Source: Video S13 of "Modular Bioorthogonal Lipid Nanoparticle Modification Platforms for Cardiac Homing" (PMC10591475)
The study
The authors coat lipid nanoparticles (LNPs) after formation with a modular protein, made of a green fluorescent membrane-anchor module (SpyCatcher fused to supercharged GFP, carrying a polymer-surfactant layer) and a second module that can add mCherry and the fibronectin-binding protein CshA. They test how such LNPs behave in cultured cells and in living zebrafish larvae.

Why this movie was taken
It belongs to a set comparing LNP coatings and free proteins in the heart, dorsal aorta and caudal vein plexus. Here the LNPs carry only the anchor module ("1-LNPs"), without CshA or mCherry. About 2 nL (roughly 3 million LNPs) was injected into the duct of Cuvier of a larva two days after fertilization, and venous vessels of the caudal vein plexus were filmed live by confocal microscopy. Green is GFP from the anchor module. Single panel; the printed clock runs from 0 to 30.30 s; scale bar 10 µm.

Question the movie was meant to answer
How is the green signal from LNPs carrying only the anchor module distributed in the caudal venous vessels, and does it move or stay in place over time?

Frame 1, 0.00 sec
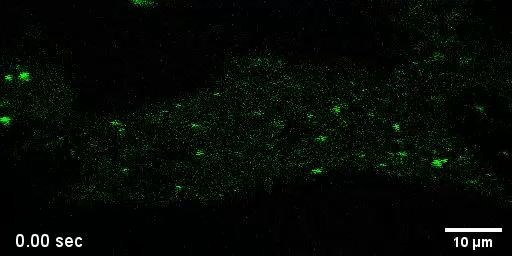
The caudal vein plexus is a network of venous channels in the larval tail that carries blood from the caudal artery back toward the heart. Flow here is slow, and in other zebrafish work its scavenger endothelial cells, using the receptor Stabilin-2, and resident macrophages dominate nanoparticle clearance (PMC9665412). An injected particle can therefore keep circulating, stick to the wall or be taken up. These LNPs lack CshA, the dedicated fibronectin-binding module. Their anchor still contains SpyCatcher, which was engineered from a bacterial fibronectin-binding protein (PMC5082641), so weak residual binding cannot be ruled out. The movie tests whether the anchor coat alone holds the LNPs in place.

At the start, GFP is already in the vessels: a faint haze fills a channel roughly 15–20 µm wide and its branches, while the surrounding tissue stays dark. The haze probably comes from LNPs too small or fast to resolve, or from anchor protein shed into plasma. Small puncta lie scattered across the lumen, many drawn out along the scan lines, as expected if they move during scanning. A few larger, brighter spots, including those in the left-hand branch, may be clusters, perhaps held at the wall or inside cells. One frame cannot separate drifting from bound particles, and endothelium and blood cells are unlabelled.

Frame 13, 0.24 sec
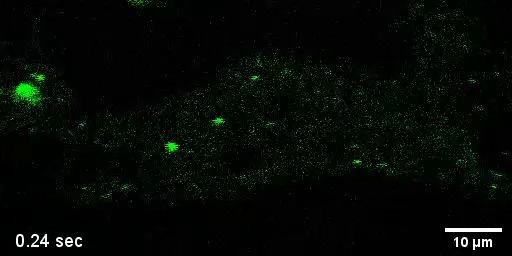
Blood flow is carrying most of the resolvable LNP signal through the plexus. The bright spot at the mouth of the left-hand branch travels about 38 µm into the main channel in 0.24 s, roughly 150 µm/s, and a second follows almost the same path. This corrects my suggestion that the brighter spots there might be held: that one was circulating, and the pair above it creeps forward at about 10 µm/s.

Speed depends on location, as expected for slower flow near the wall: a punctum beside the lower wall advances at only about 30 µm/s. A faint neighbour there stays put, so it is probably wall-bound or internalized. A GFP-bright body 4–5 µm across also enters the branch slowly; it could be an LNP aggregate or a circulating cell carrying LNPs.

A dark gap crosses the haze with the flow, probably an unlabelled blood cell displacing plasma, which supports the haze being circulating GFP signal.

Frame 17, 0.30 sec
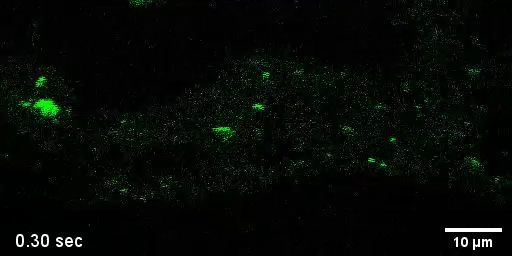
Blood flow continues to carry the anchor-only LNPs, and speed changes across the vessel as expected for plasma dragged by its walls. The two bright spots in mid-channel advance another 7–9 µm in 0.06 s, about 120–155 µm/s. Puncta near the upper and lower walls cover only about 2 µm, or 30–40 µm/s. The faint neighbour at the lower wall again stays put, as does a GFP patch just above the main channel, supporting wall binding or uptake for this minority.

The large GFP-bright body moves about 4 µm, roughly 70 µm/s, so my description of it as slow no longer fits. It passes a small punctum creeping at about 14 µm/s, which may be rolling along the wall or briefly tethered. The body now looks longer and tilted; tumbling or deformation could explain this, though motion during scanning also distorts it. Aggregate or LNP-loaded cell remains undecided.

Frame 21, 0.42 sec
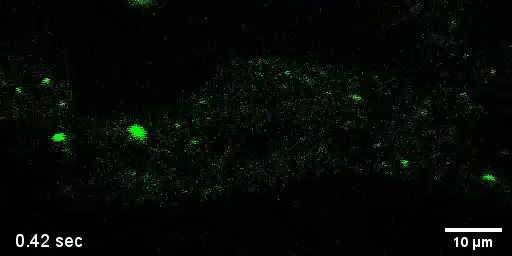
The GFP-bright body leaves the branch and joins the main current, so it is a circulating particle rather than one held by endothelium. It covers about 8 µm, then 9 µm, in successive 0.06 s steps (roughly 130–140, then 150–160 µm/s), up from 70 µm/s, probably because it moved into faster mid-stream plasma. It looks tailed partway, then compact at about 3 µm across; that is small for a whole blood cell, so I now lean toward an LNP cluster, though a cell with patchy GFP remains possible. A second, smaller body enters by the same branch at about 165 µm/s.

Near the walls, most puncta still move slowly but steadily, about 30 µm/s above and nearly 50 µm/s below, as expected from wall drag without firm capture. The punctum that the body overtook creeps on at about 8 µm/s, consistent with weak, short-lived contacts or very slow flow beside the wall. The faint lower-wall neighbour is the exception: a faster punctum passes over it at 0.36 s, and by 0.42 s it is still in the same place. It is therefore probably bound to the endothelium or internalized. The patch above the channel also stays put.

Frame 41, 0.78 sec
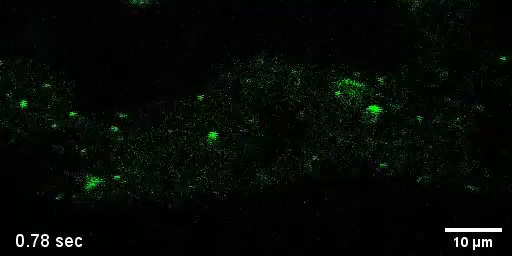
Plasma keeps the anchor-only LNPs circulating, and the vessel's shape helps set their pace. The smaller bright body slows from about 210 to 130 µm/s as it enters the wider mid-channel. A later spot crosses the same narrower entrance at about 180 µm/s, close to the earlier body's speed there, so widening probably explains much of the slowing, though heartbeat pulses may contribute.

The large GFP-bright body drifts toward the upper wall and lags at roughly 70–120 µm/s, so the smaller one overtakes it. It also fades and opens into a partial rim about 5 µm across, with a punctum travelling alongside. This weakens my preference for an LNP cluster: a circulating cell carrying LNPs on or just inside its surface now seems more likely, although defocus or tumbling could dim it too.

Another irregular body enters along the lower side. The patch above the channel remains fixed, with no clear new accumulation at the walls.

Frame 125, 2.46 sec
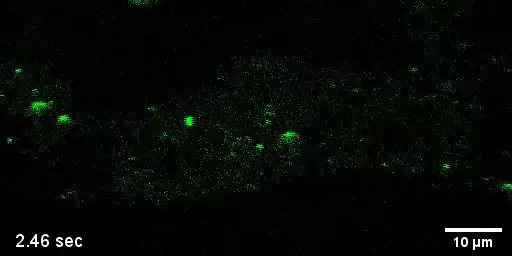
Blood flow has replaced the bright anchor-only LNP population in the channel, and none of the bright bodies seen at 0.78 s appears to have lodged in the lumen. At the mid-stream speeds measured earlier, plasma crosses this roughly 90 µm stretch in about 0.6 s, so 1.68 s allows two or three exchanges. Bright bodies become scarce around 1.62 s and numerous again by 2.46 s, so large clusters or loaded cells probably arrive irregularly. The haze still fills the lumen, as expected for a circulating pool of finer GFP-bearing material.

GFP spots also appear in both far-end branches, suggesting that the current divides there. A mid-channel body now has a bright cap over a fainter rounded zone about 4 µm across, which fits a cell carrying LNPs unevenly, though an irregular aggregate could look similar.

A small minority of GFP is held at the walls. One spot stays on the downstream lower wall, one at the tip of the tissue wedge where the current divides, and a fainter deposit along the upper wall where the channel widens. All were present from the start and none brightens, so they are probably LNPs bound or taken up before filming. Contact can also be brief: a punctum at the upstream lower wall creeps only about 1 µm from 1.44 to 1.86 s. The patch above the channel also stays put.

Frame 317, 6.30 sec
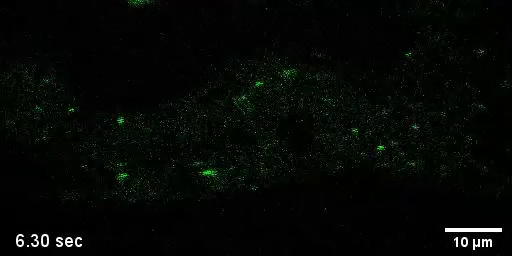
Blood flow keeps renewing the anchor-only LNPs, and after nearly 4 s more the lumen still holds a circulating population rather than a growing deposit. Bright bodies are common around 3.12 s and scarcer by 3.78 s. A large one, about 3–4 µm across, appears near the downstream fork at 5.04 s and is gone by 5.70 s. This supports irregular delivery of clusters or loaded cells. Bright spots keep appearing in both far-end branches, consistent with the current dividing there.

At 6.30 s the haze has a hole about 5–7 µm wide in mid-channel, probably an unlabelled blood cell excluding GFP-bearing plasma. The haze otherwise persists, so the fine circulating pool is not visibly cleared.

A spot near the upstream lower wall lies where one lay at 5.04 s, but that site looked empty at 5.70 s, so successive passers are likelier than binding. Farther downstream, the wall-held minority behaves differently. The spots on the lower wall and at the tip of the dividing wedge keep their places but lose roughly a third of their contrast, while the haze dims by only about a tenth. That difference fits bleaching of immobile GFP beside plasma that is constantly replaced, although slow loss from the wall is possible.

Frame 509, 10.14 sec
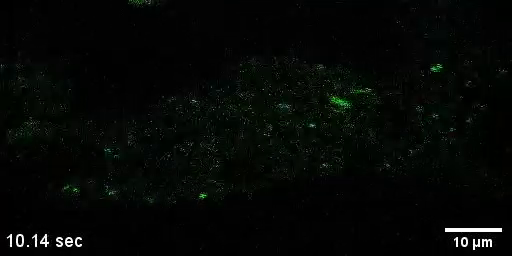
Blood flow keeps the anchor-only LNPs circulating, and the bright material takes two appearances. At 7.62 s a diffuse, rounded body 4–5 µm across passes beneath the upper wall while another, farther downstream, carries a bright cap over a fainter zone. This repeats the form seen at 2.46 s and could be blood cells bearing LNPs unevenly. By contrast, the dense bodies at 8.22 s and the pair at the channel entrance at 8.88 s are only about 2–2.5 µm across, more like LNP clusters. All are gone from those positions at the next sampled time.

The slowest moving material hugs the upper wall. Where the channel widens, next to the faint fixed deposit, one GFP spot creeps only about 4–5 µm between roughly 8.6 and 9.7 s, near 4 µm/s, before a second slow spot catches it up. Rolling or repeated brief adhesion to the endothelium would explain this, although plasma is also very slow in such a recess.

Puncta pass along the upstream lower wall without settling, while the downstream lower-wall spot stays fixed. The haze varies no more than its usual frame-to-frame scatter, so nothing here indicates clearance.

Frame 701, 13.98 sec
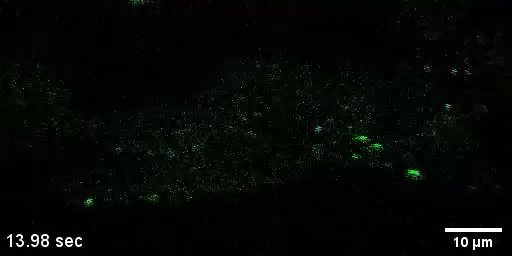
Blood flow delivers another burst of the anchor-only LNPs, then starts to carry it away, so delivery is still irregular and nothing is building up in the vessel. At 12.72 s mid-channel is nearly free of bright bodies while a large one sits in the left-hand branch. By 13.38 s at least seven occupy the channel, including a two-lobed body 3–4 µm long that could be joined clusters or one unevenly loaded cell. By 13.98 s most have left, with a small group near the downstream fork.

The body on the lower wall at 13.38 s is the one about 30 µm downstream at 13.98 s. It averages roughly 50 µm/s, matching earlier near-wall speeds, and passes the fixed lower-wall spot without stopping. Being close to that site is therefore not enough for capture.

Farther upstream, spots recur along the lower wall from 10.14 to 11.46 s because slow puncta stream past one after another; none settles. The haze is unchanged within its normal scatter. The wall-held spots and the patch above the channel stay put.

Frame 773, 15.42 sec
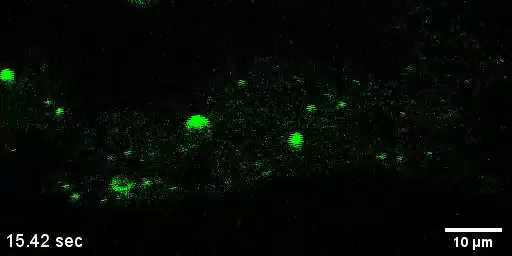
Blood flow first flushes the last burst of anchor-only LNPs out through the downstream fork, leaves a lull, then delivers a heavier load, so the bright signal still reflects passing traffic. Mid-channel is almost empty of bright bodies at 14.94 s. A large one appears at the upstream end by 15.18 s, and at 15.42 s two intense bodies about 3–4 µm across ride in the stream, with another in the left-hand branch.

Beside the lower wall, a new body nearly 4 µm wide has a bright rim around a darker centre. That could be a blood cell carrying LNPs on or just inside its surface, though a loose or partly out-of-focus aggregate is possible.

A wall-hugging punctum shows a complete brief arrest. It advances at about 25–45 µm/s, holds within about 1 µm from 14.46 to 14.76 s, then moves off again at about 25–30 µm/s before fading from view. Mid-stream puncta keep travelling at over 100 µm/s during the pause, so a flow pulse does not explain it. A short-lived bond to the endothelium, or a particle caught briefly in nearly still plasma, fits better. The anchor coat can therefore touch the wall without being held there. The fixed wall spots and the patch above stay in place.

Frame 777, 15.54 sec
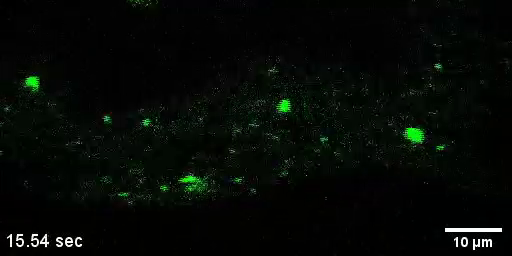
Blood flow carries the whole heavy load downstream, and the ring-like body beside the lower wall is clearly circulating rather than captured. It advances about 6 µm per 0.06 s step, roughly 95–105 µm/s, while its rim gives way to a bright cap over a diffuse, fainter zone. This links the rim and cap forms noted earlier: a tumbling blood cell bearing LNPs unevenly could show both, although a loose aggregate could too, and scanning distorts moving bodies.

The two intense bodies diverge in speed. One slows from about 140 to 120 µm/s as it moves into the upper part of the widening channel, while the other speeds from about 160 to nearly 190 µm/s toward the downstream fork. A third, still in the left-hand branch, manages only about 40 µm/s, so local vessel shape and path probably matter more than a uniform heartbeat pulse.

The patch above the channel stays fixed, and nothing newly lodges.

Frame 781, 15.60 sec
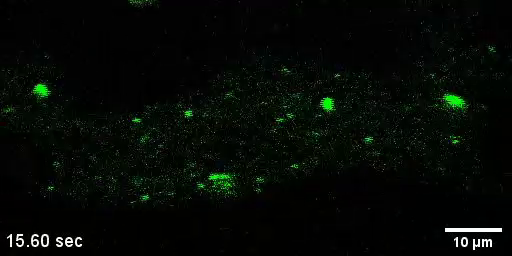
Blood flow divides at the downstream fork, and one of the two intense GFP-bright bodies now turns with it. After running toward the fork, it swings into the upper path, covering about 9 µm in 0.06 s (roughly 150 µm/s, down from nearly 190). A small punctum just ahead of it apparently moves only about 3 µm, near 50 µm/s. Slow flow where the stream splits against the far wall would explain this better than binding, since both keep moving. A fainter punctum already in the upper branch appears to continue outward, supporting the earlier inference that the current divides here.

The other intense body holds about 125 µm/s in mid-channel, and a small punctum beside its path travels at a similar speed, so plasma probably sets their pace rather than size. The capped, diffuse body near the lower wall slows slightly to about 80–85 µm/s but is not captured. The patch above the channel remains fixed.

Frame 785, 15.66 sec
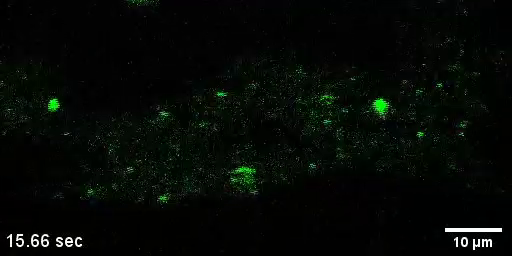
Blood flow carries the second intense body toward the fork, and it speeds up on approach much as the first one did: about 9 µm in 0.06 s, roughly 155 µm/s, up from 125. A small punctum below its path apparently covers a similar distance, so plasma, not particle size, still seems to set the pace. The first body is no longer visible in the upper path. It most likely left the field or the focal plane, though its exit was not seen; nothing shows it being captured.

The body in the left-hand branch quickens to about 55 µm/s as it turns toward the main channel. Beside the lower wall, the capped body slows further, to about 70 µm/s, and its cap weakens into a patchy, rounded zone 4–5 µm across. That again fits a tumbling blood cell bearing LNPs unevenly, although a loose aggregate remains possible. A nearby wall punctum moves at roughly 55 µm/s, and the patch above the channel stays fixed.

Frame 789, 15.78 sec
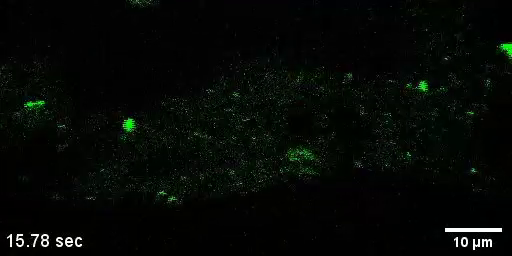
Blood flow carries the second intense GFP-bright body into the upper path of the downstream fork, and it reaches the field edge at roughly 200 µm/s. This supports my reading that the first body left by the same route rather than being captured. A smaller body, probably the faint one seen just behind it at 15.66 s, follows at about 130, then 160 µm/s, and also swings upward. Different-sized loads therefore continue to share the plasma's path and acceleration.

The body leaving the left-hand branch speeds up from 55 to about 110, then 130 µm/s as it joins the main stream, and another enters behind it. The diffuse, capped body recovers to roughly 80–95 µm/s, so its earlier slowing was not the start of adhesion.

Beside the lower wall, one punctum apparently advances only 0.5–1 µm per 0.06 s step. Brief wall contact could explain this, though neighbouring puncta make its identity uncertain. The patch above the channel stays fixed.

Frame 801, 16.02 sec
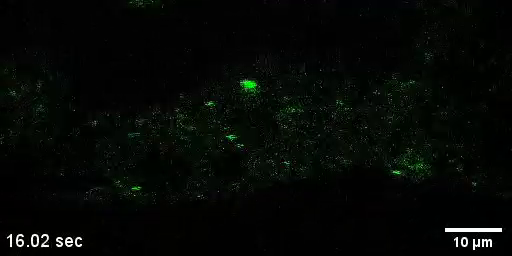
Blood flow sorts the anchor-only LNPs by their position in the stream, not by size alone. The intense body that left the left-hand branch hugs the upper wall as the channel widens and slows steadily, from about 115 to 100, 85 and then 70 µm/s. A much smaller punctum in mid-stream apparently holds about 160 µm/s over the same stretch and almost catches up. Wall drag and local widening explain this better than a heartbeat pulse, which should slow both; nothing shows the large body being captured.

The smaller body at the fork swings into the upper branch at about 185 µm/s and is gone by 15.90 s, repeating the exit route. The diffuse body reaches roughly 105 µm/s, then drops to about 55 near the lower side of the fork, its cap now lost in a patchy zone about 5 µm across. A tumbling, LNP-bearing cell or a loose aggregate still fits.

The possible wall contact was brief at most: that lower-wall punctum apparently speeds up to nearly 60 µm/s. The patch above stays fixed.

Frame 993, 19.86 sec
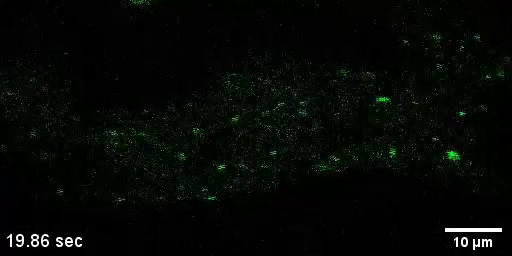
Blood flow keeps renewing the anchor-only LNPs, and both sides of the downstream fork drain the channel. The patchy body last seen at the lower side of the fork can be followed without a break into the lower path. It slows to roughly 20–50 µm/s and, from about 16.1 to 16.3 s, condenses from a diffuse zone about 5 µm across into an intense body about 3 µm wide, then leaves the field after 16.62 s. One particle has thus appeared as rim, cap, diffuse zone and dense body within about 1.2 s. A compact cluster moving through the focal plane while tumbling explains this most simply; a cell with LNPs on one side remains possible. Another bright body takes the lower side of the fork at 19.86 s.

At the upper margin of the left-hand branch, a punctum creeps only about 2 µm from 18.06 to 18.54 s, until a larger body catches it; both leave by about 19 s, so this wall delay was brief.

GFP-bright bodies recur at the upper-wall bend at 17.94 and 19.20 s but not at 17.28, 18.54 or 19.86 s, so this is a repeated route rather than an adhesion site.

The haze still fills the lumen. The fixed spots on the lower wall and at the fork tip continue to fade, so nothing indicates growing wall capture.

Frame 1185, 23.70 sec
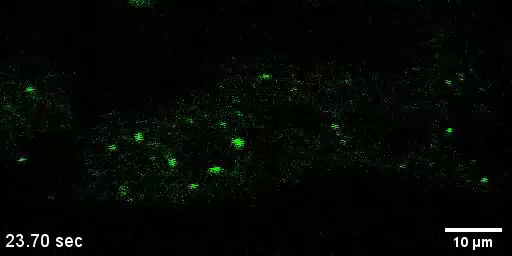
Blood flow keeps delivering the anchor-only LNPs in bursts, and this interval runs from a lull to a dense new load without visible wall build-up. The bright bodies in mid-channel at 20.46 s have passed on by 21.12 s. An exceptionally bright one, about 4 µm across, then appears at the outer edge of the left-hand branch and is gone by 21.78 s, so even this large cluster or loaded cell was not held there. A body beside the lower wall at 22.38 s is likewise gone by 23.04 s. By 23.70 s at least six bodies occupy the upstream channel.

At 23.70 s the haze is missing from a gap about 10 µm wide between the left-hand branch and the channel, most likely where unlabelled blood cells displace plasma; compression may sharpen its edge.

Spots in the left-hand branch at 23.04 and 23.70 s lie only 1–2 µm apart, but they are different particles. The first moves off at about 45–55 µm/s and is gone by 23.22 s, and the second arrives later. The same place is a route, not an adhesion site. The faint spots on the downstream lower wall and at the fork tip remain fixed and continue to dim, and the patch above the channel stays in place.

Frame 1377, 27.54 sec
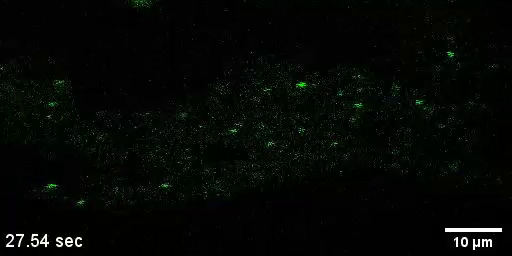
Blood flow clears the dense load of anchor-only LNPs seen at 23.70 s and then slows. Mid-stream puncta travel at a median of about 85 µm/s after 25.4 s, down from about 125–135 µm/s earlier. Weaker cardiac drive or a shift of flow to other plexus channels could explain this, but neither is reported here.

A GFP-bright body that enters the left-hand branch at 26.1 s behaves unlike the passing traffic. It stays on the upper margin, nearly stops between 26.4 and 26.6 s, and advances only about 10 µm by 27.54 s, near 7 µm/s, dimming and brightening on the way. A cluster or LNP-bearing cell rolling along the endothelium would fit, though very slow flow in the margin could also delay it.

Elsewhere particles pass freely. Bodies near the upper-wall bend at 26.22 and 26.88 s are different ones. A body about 6 µm long, with two dense ends joined by a fainter strand, crosses mid-channel at 26.88 s and is gone by 27.54 s; two linked clusters or an unevenly loaded cell could explain it, though scanning may stretch it. Small spots recur at the lower upstream corner without settling.

Haze has refilled the gap seen at 23.70 s. The fixed wall spots persist faintly.

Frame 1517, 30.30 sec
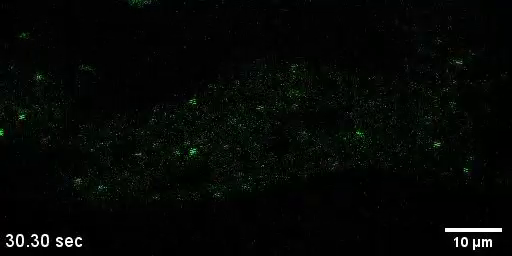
Blood flow delivers one more burst of anchor-only LNPs and clears it, while one slow body stays behind. That body creeps on along the upper margin of the left-hand branch to the corner beside the main channel by about 27.96 s. For the remaining 2.4 s it stays within about 5 µm, drifting slightly back out of the stream and changing from compact to a faint arc 3–4 µm wide. Successive passers cannot explain it, because the same object can be followed throughout. It may be an LNP cluster or LNP-bearing cell contacting the endothelium, or be caught in nearly still plasma in the corner; uptake cannot be claimed.

The rest passes, at about 90 µm/s in mid-stream. A body 4–5 µm across near the upper wall goes from diffuse at 28.38 s to an arc at 28.44 s, a cap at 28.50 s and a dense spot by 28.68 s, then enters the upper branch. This again suggests one cluster moving into focus, though an unevenly loaded cell is possible. At 28.92 s bright bodies lie on both sides of the downstream fork.

The haze persists around dark gaps that are probably unlabelled blood cells. The fixed spots on the lower wall and at the fork tip are now faint. Over 30 s the anchor coat gives mostly passing signal with a small held minority; slower uptake remains untested.

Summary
The caudal vein plexus carries slow venous blood, and its endothelium is known from other zebrafish work to scavenge nanoparticles (PMC9665412). Here, plasma carries the anchor-only LNPs through one channel and its branches. GFP appears as a fine luminal haze, small puncta and bright bodies of about 2–6 µm. Mid-stream bodies travel at about 100–200 µm/s early on and near-wall puncta mostly at 30–50 µm/s, as expected from wall drag. Bright bodies come and go throughout, with heavy loads near 13.38, 15.42, 23.70 and 28.44 s, only slightly more clumped than random arrival. From 15.42 to 16.62 s, bodies of different sizes follow the flow into both branches of the downstream fork. After about 25.4 s mid-stream flow slows from roughly 125–135 to 85–90 µm/s. A small minority is held: spots on the downstream lower wall and at the fork tip, and a faint upper-wall deposit, are present from 0.00 s. The two spots stay fixed and fade by about 70–80% while the haze loses only about 10–20%; the upper-wall deposit soon becomes barely detectable.

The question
Anchor-only LNP signal is distributed through the venous lumen as haze and discrete bodies, and most resolvable signal moves. Tracking from 15.42 to 16.62 s shows this best, because individual bodies can be followed until they leave. The exceptions are the wall spots, which do not move, and a few slow or paused particles: one at the lower wall from 14.46 to 14.76 s that then resumed, and one body that crept along the left-hand branch from 26.1 s and stayed at its corner until 30.30 s. No wall signal grows, so 30 s brings no visible accumulation. The movie answers clearly for bright bodies, but only partly overall: single LNPs are unresolved, endothelium is unlabelled, the time from injection to filming is not given here, and slower uptake or CshA's effect cannot be judged.

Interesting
1. Rims, caps, diffuse zones and dense bodies are views of the same particles. One body went from rim to cap to diffuse zone to dense spot (15.42–16.62 s), and another from diffuse to arc to cap to dense (28.38–28.68 s). Compact clusters tumbling through focus explain this most simply. Unlabelled blood-cell shadows in the companion movie S14 are larger, about 8 by 4 µm, but cells loaded on one side are not excluded. Labelling erythrocytes (gata1) and leukocytes, with faster volume imaging, would test this.

2. Dense bodies of 2–4 µm far exceed a typical single LNP, so clusters probably form or enter with the injection. Confidence that they are not single LNPs is high; their cause is unknown. Sizing LNPs in plasma, and a second lipid dye, would show whether clusters form and whether the haze is LNPs or shed anchor protein.

3. The fixed wall spots fade while the haze is maintained, as expected if immobile GFP bleaches and circulating GFP is replaced; slow loss is the alternative. They are probably LNPs bound or taken up before filming. SpyCatcher's origin in a fibronectin-binding protein (PMC5082641) makes residual binding worth testing. The patch outside the channel loses only about a sixth, mostly in the first 8 s, so it may be autofluorescence or a larger store. Uninjected siblings, fli1a and mpeg1 reporters, bleach-recovery tests and stabilin mutants would distinguish these.

